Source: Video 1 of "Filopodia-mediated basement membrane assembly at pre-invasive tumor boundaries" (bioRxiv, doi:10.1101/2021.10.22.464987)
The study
The authors silence MYO10, a motor protein known to induce filopodia (thin actin-rich cell protrusions), in MCF10DCIS.com cells, a human breast line used to model ductal carcinoma in situ, and compare cell behaviour in culture and in mouse xenografts.

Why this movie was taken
It is part of the basic description of migration in culture. A cell sheet was grown in an insert, the insert was removed and a fibrillar collagen gel was cast on top; after about 1 day the cells were filmed moving beneath the gel. Top row: shCTRL (control shRNA). Bottom row: shMYO10 (MYO10 silenced; pool of four single-cell clones). Left: raw images of nuclei labelled with SiR-DNA (grey). Right: the same images with local tracks from automatic detection (StarDist) and tracking (TrackMate); track colour only identifies each track, not speed. Spinning-disk confocal, 20x objective, one image every 10 min; clock in h:min, 00:00 to 14:10. Scale bar 100 µm.

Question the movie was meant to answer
How do cells in the sheet and at its edge move over time, and does this differ between control and MYO10-silenced cells?

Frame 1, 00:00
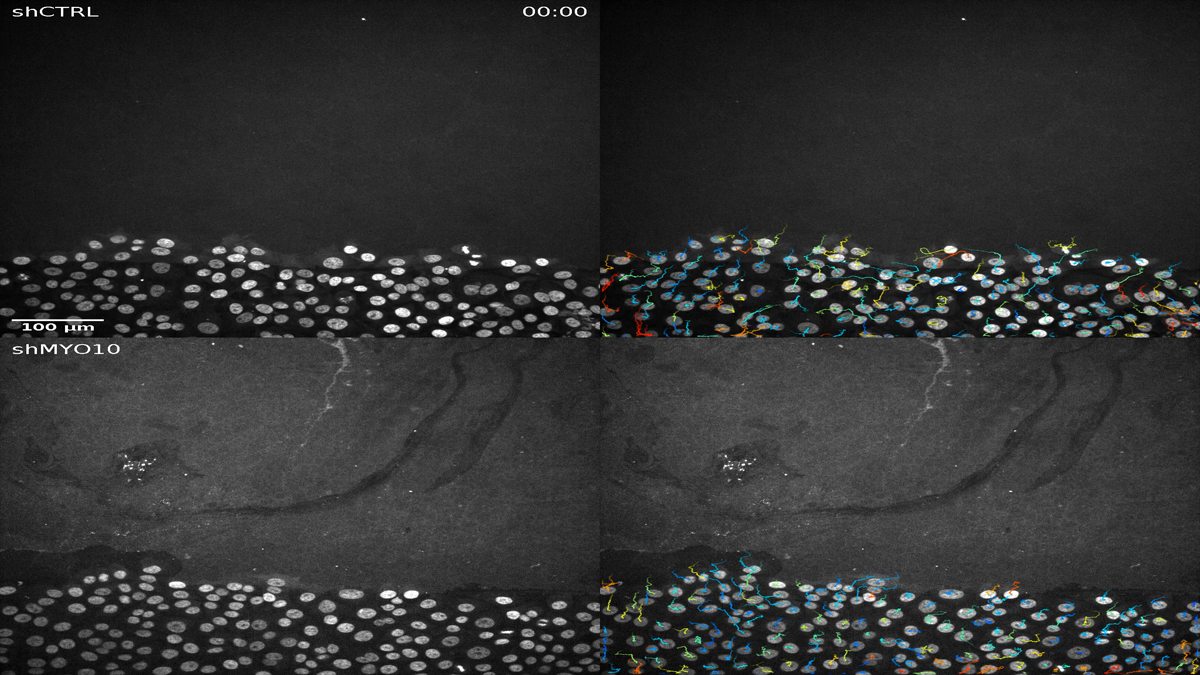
Two sheets of MCF10DCIS.com cells, with or without MYO10, border empty space beneath fibrillar collagen. They can advance only if edge cells gain traction while followers keep up or are pulled along. In epithelial sheets generally, actin-driven protrusions grip matrix through integrins, while cadherin junctions transmit force between neighbours. MYO10 is known to carry integrins toward filopodial tips, so silencing it could weaken edge cells' matrix probing and alter their speed, persistence or coordination. SiR-DNA marks nuclei, so the movie follows cell displacement and cannot show filopodia, junctions or collagen fibres directly.

Both populations start as crowded sheets with similar, slightly uneven fronts, but the silenced sheet holds roughly a fifth more nuclei in a similar area, and crowding alone can slow cells. Dim signal just beyond some control edge nuclei is probably cytoplasm or lamella. A few small, very bright nuclei may be dividing or dying; one frame cannot tell. The tracks already drawn at time zero probably preview coming movement: some point into the gap, others wander sideways or stay compact, so motility appears mixed in both sheets. Streaked, brighter background on the shMYO10 side warns that the two substrates may not be identical. The picture is stretched along the margin (nuclei about 16 µm across look like flattened ovals), so distances toward the gap are about 1.8 times longer than the scale bar suggests.

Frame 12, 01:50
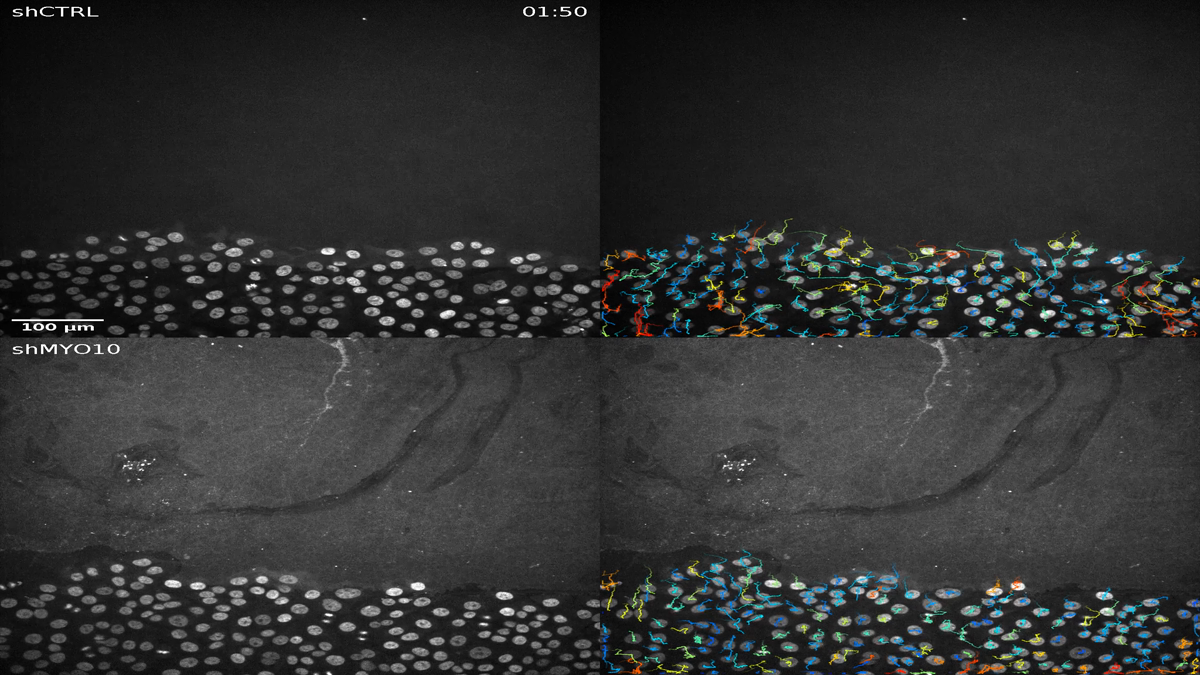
Both sheets begin to creep into the gap, but over nearly two hours the fronts gain only 7–8 µm on average, about half a nuclear diameter, and no cell breaks away. Edge cells are not all steering the same way. One bright control edge nucleus slides roughly 30 µm along the margin within the first hour and slips slightly backward, then stalls, while two neighbouring shMYO10 edge nuclei drift gapward by about 5 and 15 µm and stay side by side. Such paired movement fits cells held by junctions, though nuclei alone cannot prove coupling. Pull into free space probably competes with attachment to neighbours, which would explain the slow, sideways-leaning start.

Cells are also proliferating. At the control edge, a chromatin plate splits at 00:20 and becomes two rounded nuclei by about 00:40, so at least this bright figure from the first note was a division. Further condensed bars and pairs appear deeper in both sheets, and new daughters may add crowding there.

The fronts look alike, but across the sheets control cells already wander farther, with a median displacement of about 14 µm against 9 µm in silenced cells. The denser silenced sheet could contribute, so this is a lead rather than a proven MYO10 effect.

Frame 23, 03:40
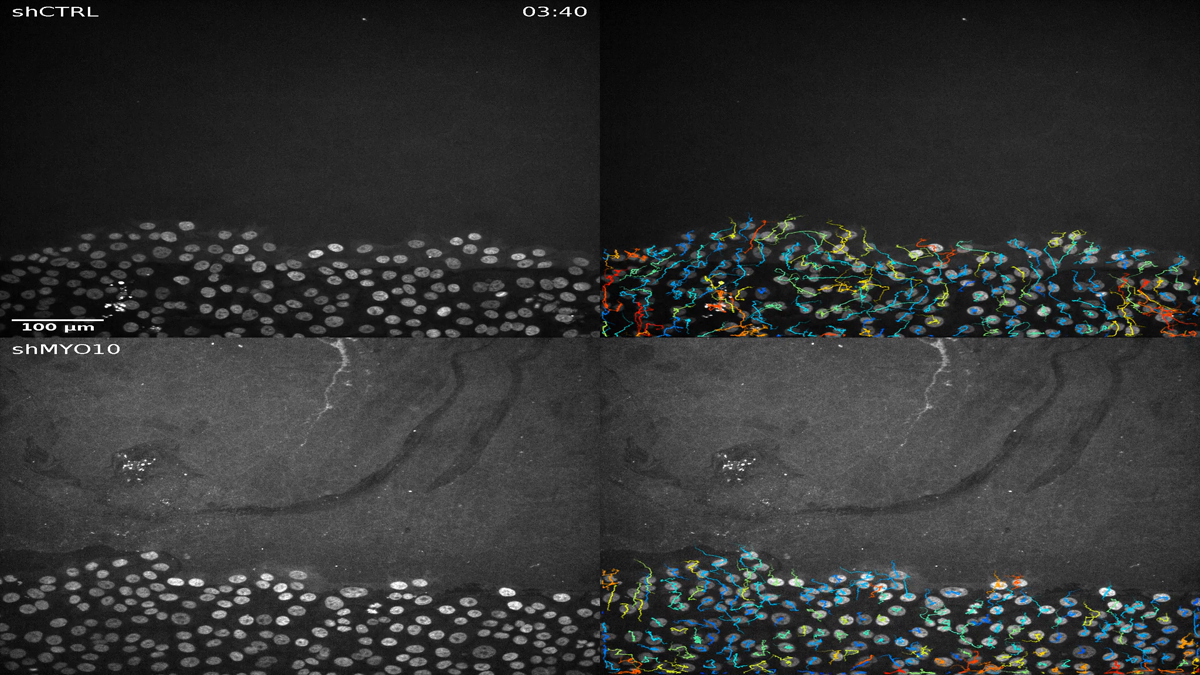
The control front is becoming uneven as small groups of edge cells advance faster than the cells between them. Nuclei on its larger bulge move outward by up to about 20–25 µm, more than a nuclear diameter, and those on the smaller one by roughly 10–15 µm, while the bright nucleus that stalled earlier, in the dip between them, slips slightly back and drifts along the margin. Local differences in protrusion or junctional pull probably produce this unevenness. The shMYO10 edge cells creep forward less, about 7 µm on average against 11 µm, and their paired bright nuclei still advance together, consistent with coupling. Across the sheets, control cells are displaced by a median of about 13 µm and silenced cells by 8 µm, so the difference in motility persists, though unequal crowding and substrates keep it from being assigned to MYO10.

Behind the control front, at least one cell probably dies by apoptosis. Sparse specks appear from about 02:10, become clustered bright fragments by 03:00, and persist. Unlike mitosis, they do not resolve into two nuclei. Tracks on this debris should not count as migration. Condensed bars and paired chromatin in the shMYO10 interior suggest that those cells are dividing too.

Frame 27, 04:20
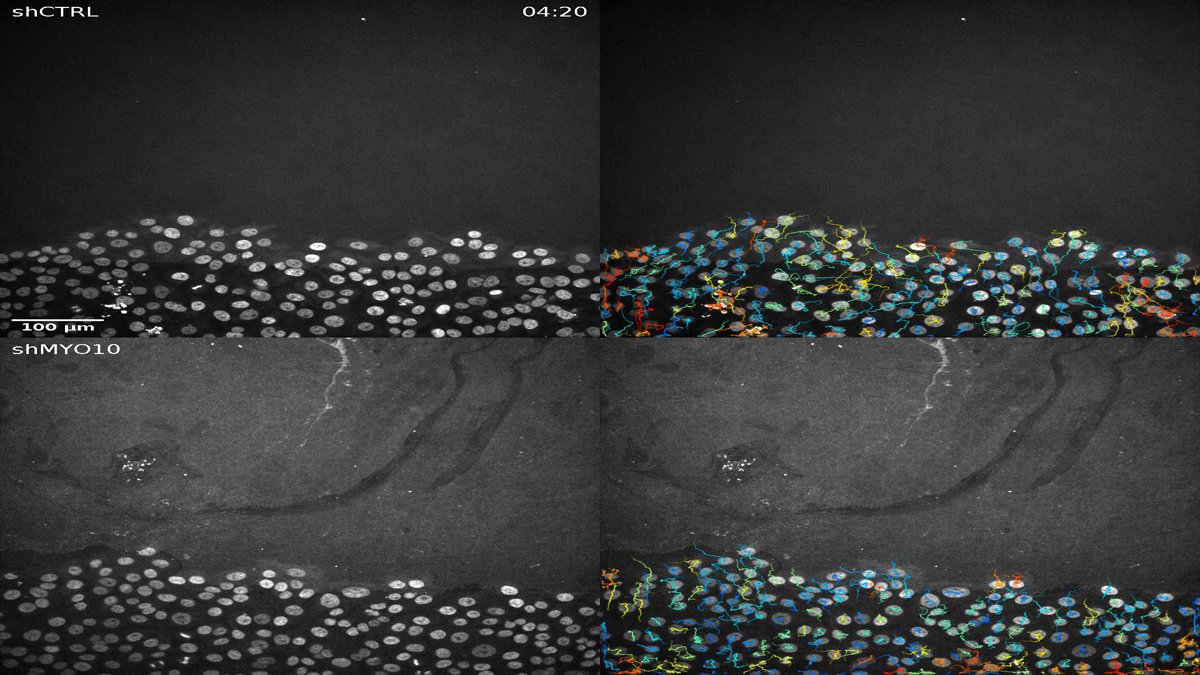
The cells of both sheets keep pressing into the gap, without any cell breaking out. Over these 40 min the control edge nuclei gain about 5 µm on average and the fastest about 10–13 µm, whereas the silenced edge nuclei gain about 3.5 µm and at most 8 µm. The paired bright shMYO10 edge nuclei barely move but stay together. Beside the lagging cell in the control dip, a neighbouring nucleus slides roughly 20 µm along the margin, so control cells are shuffling as well as advancing. Across the sheets, control cells again move farther, by about 6 µm against 3 µm, while attachment and crowding probably restrain both.

The clearest change is mitotic entry behind the control front. One ordinary nucleus turns speckled by 04:00, as its chromatin condenses, compacts by 04:10 and forms a narrow bar by 04:20, consistent with a metaphase plate seen edge-on, reached within about 20 min. Compact bright figures deep in the shMYO10 sheet are probably also mitoses.

A second group of fragments brightens near the earlier dying control cell, probably another apoptosis, though material entering focus is possible. Control nuclei brighten together at 04:20, so that is more likely imaging than DNA condensation.

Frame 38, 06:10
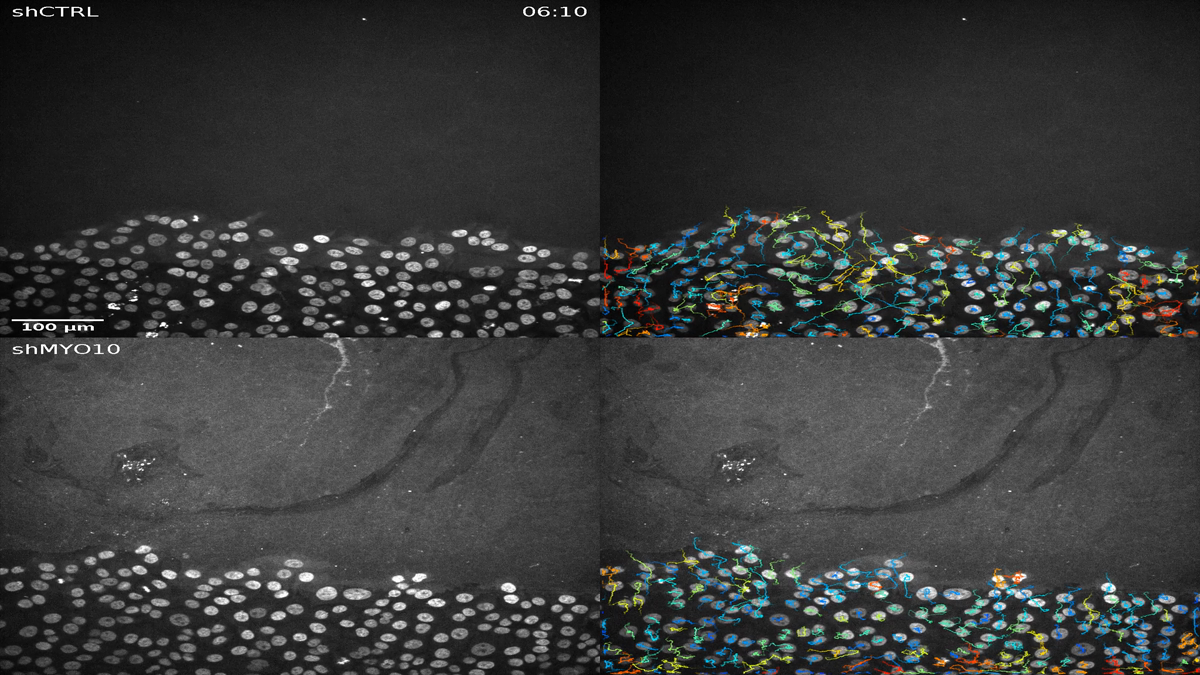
The cells of both sheets combine slow creep with division, and cells at the very margin divide too. One of the paired bright shMYO10 nuclei condenses by 04:30, forms a narrow metaphase-like bar by 05:00 and splits by about 05:20. Its spindle points toward the gap, so one daughter is set outward beside its former partner and the other behind. In HeLa cells, mitosis weakens integrin grip on matrix while strengthening adhesion to neighbours [PMC10104879]. A similar switch would explain why the group stays together although the dividing cell probably contributes little traction. Spindle-driven separation of daughters should not be read as migration.

Advance remains local. One shMYO10 edge nucleus moves nearly 20 µm outward behind a dim fan that is probably its lamella, while the control nucleus lagging in the dip gains a similar amount. The foremost cell of the large control bulge gains little as it enters mitosis, speckled at 06:00 and plate-like at 06:10, but nuclei on the flank gain about 15–20 µm, and faint, narrow cytoplasm-like streaks reach ahead of some. The control debris persists. Average edge gain is the same in the two sheets, about 8 µm, even though control cells as a whole still move somewhat farther.

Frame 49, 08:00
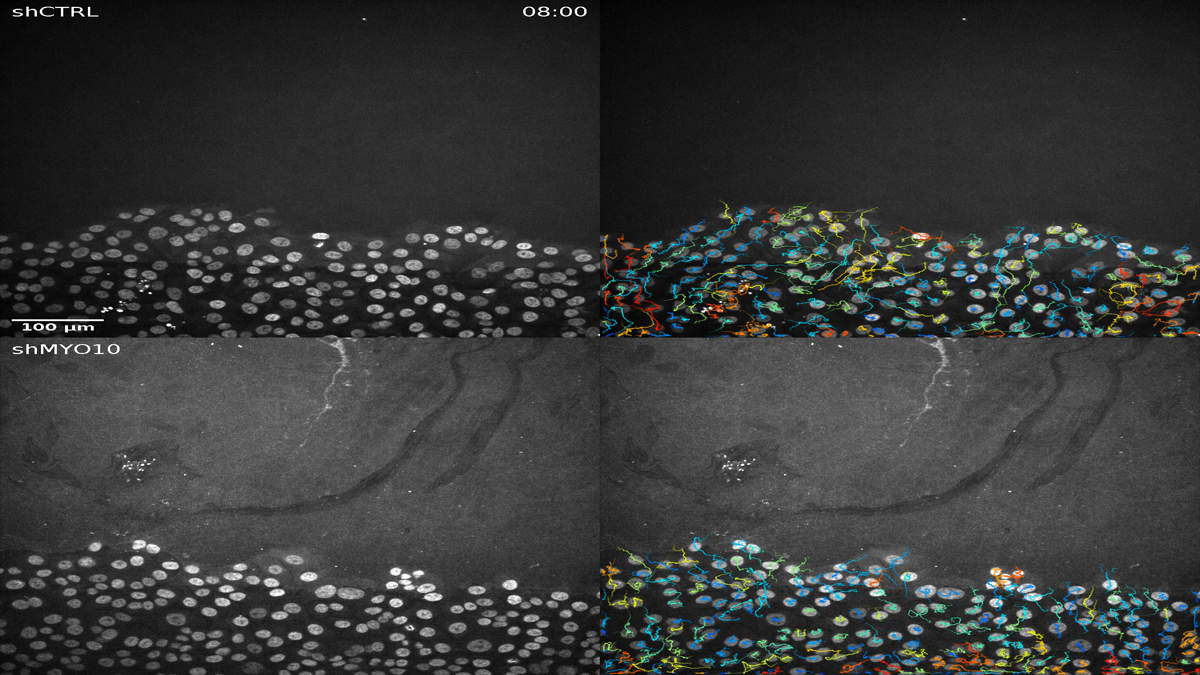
The cells at both margins are now dividing while the sheets creep outward, so part of the change at the fronts is new daughters rather than migration. In the shMYO10 edge group, the remaining partner condenses to a bar by 06:30 and splits by 06:50. Its daughters join those of its earlier-dividing neighbour in a tight cluster of small nuclei, consistent with retained cohesion. The control cell at the crest of the larger bulge splits at about 06:30–06:40. The bright control cell lagging in the dip, now just behind a neighbour that has moved ahead of it, condenses by 07:40 and forms a metaphase plate by 07:50–08:00.

The control cells advance mainly on one flank of that bulge, where nuclei move by roughly 20 µm into space previously holding only faint cytoplasm-like streaks. This fits protrusion first, nucleus following. The shMYO10 nucleus behind the broad fan gains only about 8 µm, so a spread lamella does not guarantee rapid advance, yet silenced nuclei on another protruding part of their front gain about 15–20 µm. Average edge gain is similar, about 7 µm in each sheet. Away from the front the sheets still differ: control cells move a median of about 11 µm and silenced cells 8 µm. No cells detach.

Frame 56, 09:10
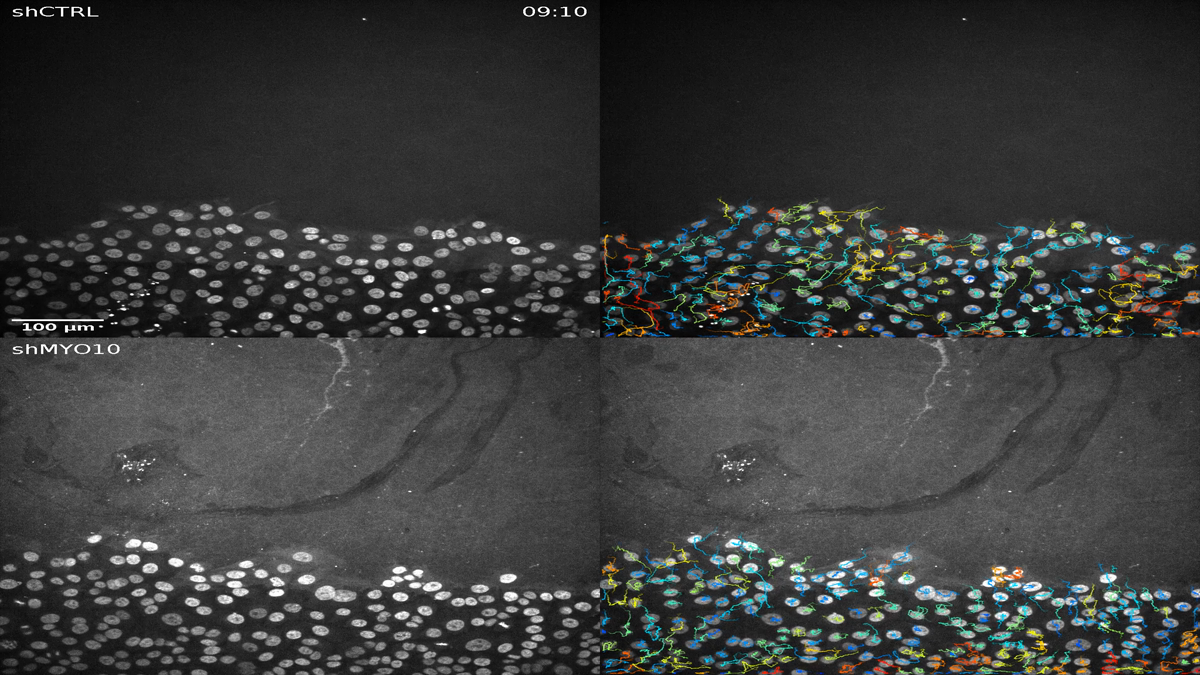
The cells of both sheets keep dividing as they creep outward, and the latest divisions are returning to interphase. In the shMYO10 edge cluster the daughter nuclei enlarge and space out slightly without dispersing, as expected when chromatin decondenses and the cells respread while staying attached. The control cell lagging in the dip divides: its plate splits at 08:10, and by 09:10 two small nuclei lie apart, one tucked behind the bright edge nucleus. Deeper in the control sheet, a metaphase-like bar at 08:50 becomes two separated chromatin masses by 09:00, so chromosome separation took under 10 min.

Migration stays slow and unevenly directed. The shMYO10 nucleus behind the broad fan moves about 10 µm obliquely, partly along the margin, so that cell's lamella is not driving direct advance. Some edge nuclei in both sheets gain roughly 10–15 µm, including two on the smaller control bulge, while a neighbour there slips back about 8 µm. Edge gain averages about 6 µm in control and 5 µm in silenced cells, and whole-sheet displacement 8 and 6 µm, so the gap between the conditions is narrow over this interval. No cell detaches. The shMYO10 nuclei brighten together, probably through imaging or dye signal rather than condensation.

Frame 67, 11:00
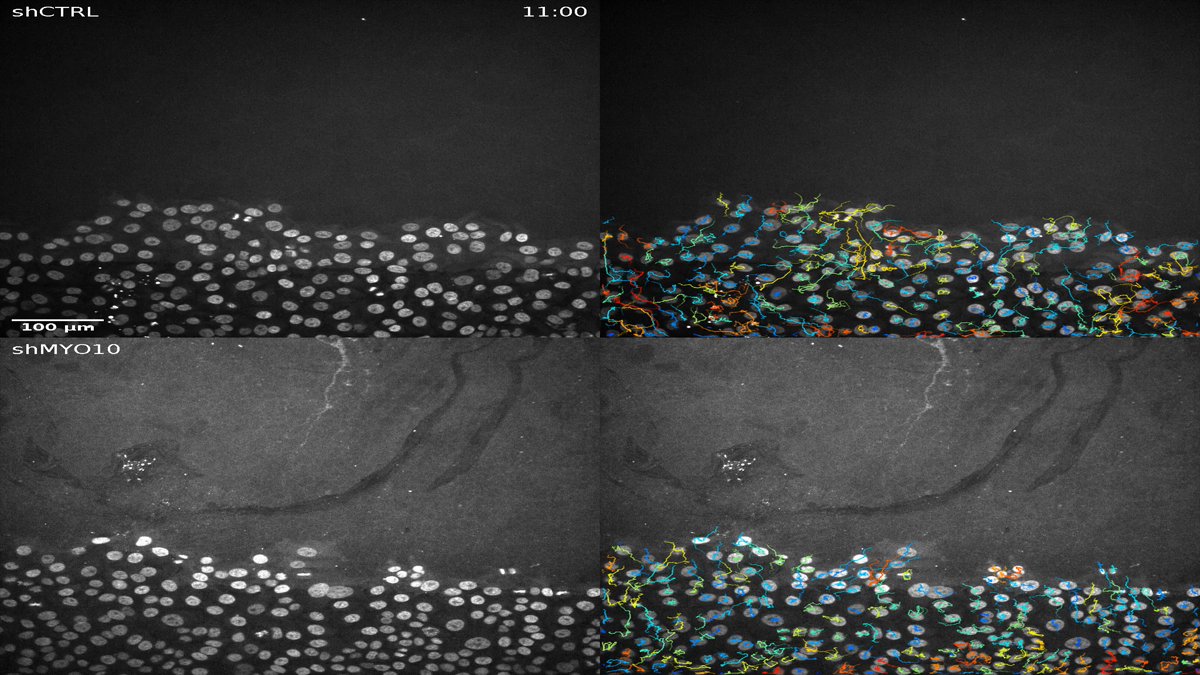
The sheets' margins are spending much of their activity on division, and edge advance is the slowest of the movie so far, about 2 µm per hour in both. The silenced margin has a burst of mitoses. An edge nucleus there is oval at 10:00, condensed and irregular by 10:10–10:20, a plate by 10:40 and two separated chromatin masses at 10:50, so this cell goes from interphase to anaphase within an hour. Its spindle lies along the margin, so the daughters are set side by side. Next to the broad-fan cell, another silenced cell forms a metaphase plate lying parallel to the margin, so its spindle points toward the gap; edge spindles share no single orientation. On the larger control bulge, a cell condenses by 10:10 and splits at 10:50.

One shMYO10 edge nucleus slides steadily toward the fan cell, about 15 µm along the margin and 10 µm outward, while the fan cell itself gains about 9 µm outward. Silenced cells can therefore still move and do keep an outward bias. Much of the control bulge crest holds its position, and cells in the dip slide up to 20 µm along the margin toward it. Across the sheets, control cells cover more ground, a median of about 12 µm against 7 µm, although the fronts do not show it. The earlier shMYO10 daughters remain clustered and no cell detaches.

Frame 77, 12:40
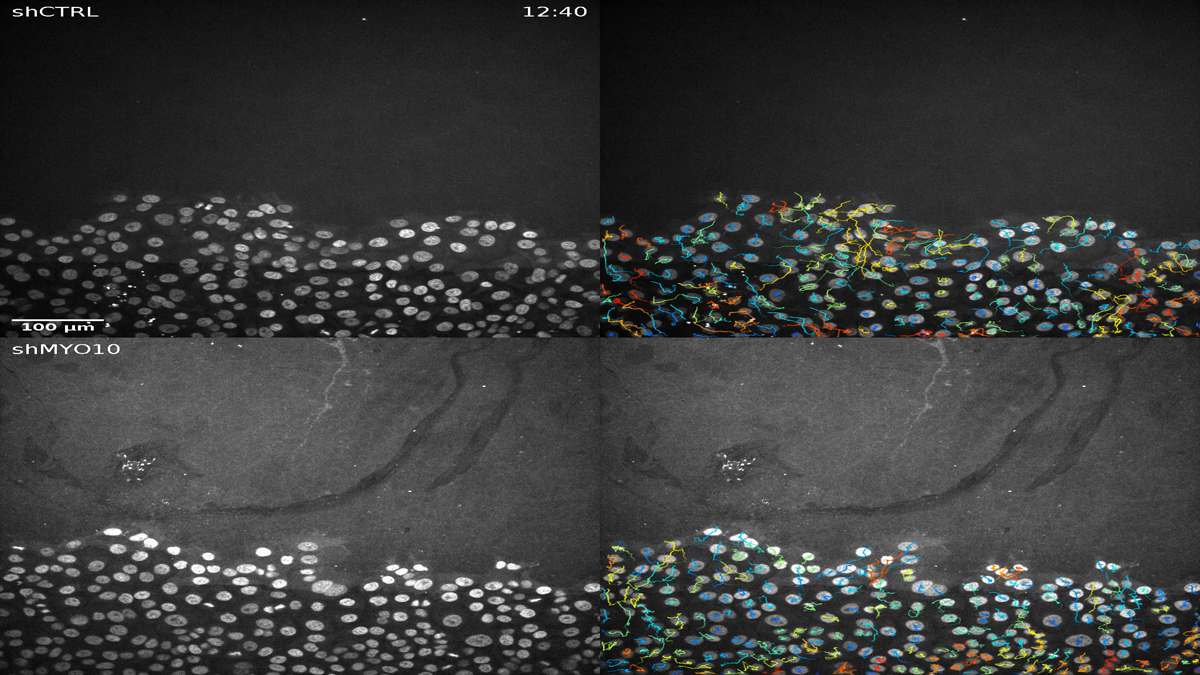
The sheets resume their outward creep, to about 4–5 µm per hour at both edges, while edge cells continue to divide. In the shMYO10 margin cell that was in anaphase at 11:00, the two chromatin masses round up into separate nuclei and remain side by side at 12:40, consistent with a spindle along the edge and continued attachment. The silenced cell beside the broad-fan cell splits at 11:10–11:20 toward the gap, leaving its daughters stacked one behind the other. The earlier daughter cluster also stays together.

Silenced cells also change places. A nucleus that lay behind the front row moves about 30 µm outward, past its neighbours, and enters the edge between the fan cell and the cell that had slid along the margin. That last cell gains about 13 µm gapward and the fan cell about 11 µm. At another protruding part of this front, bright nuclei shift outward by roughly 8–18 µm, keeping their order, which fits locally coupled movement. Control bulge nuclei also advance by about 10–17 µm, so that front had paused rather than stopped; new tension or traction at the edge is a possible cause. A control cell on the bulge itself is condensed at 12:00 and splits by 12:30.

No cell detaches. The edges gain similar distances, and whole-sheet displacement differs only modestly here, about 10 µm in control and 8 µm in silenced cells.

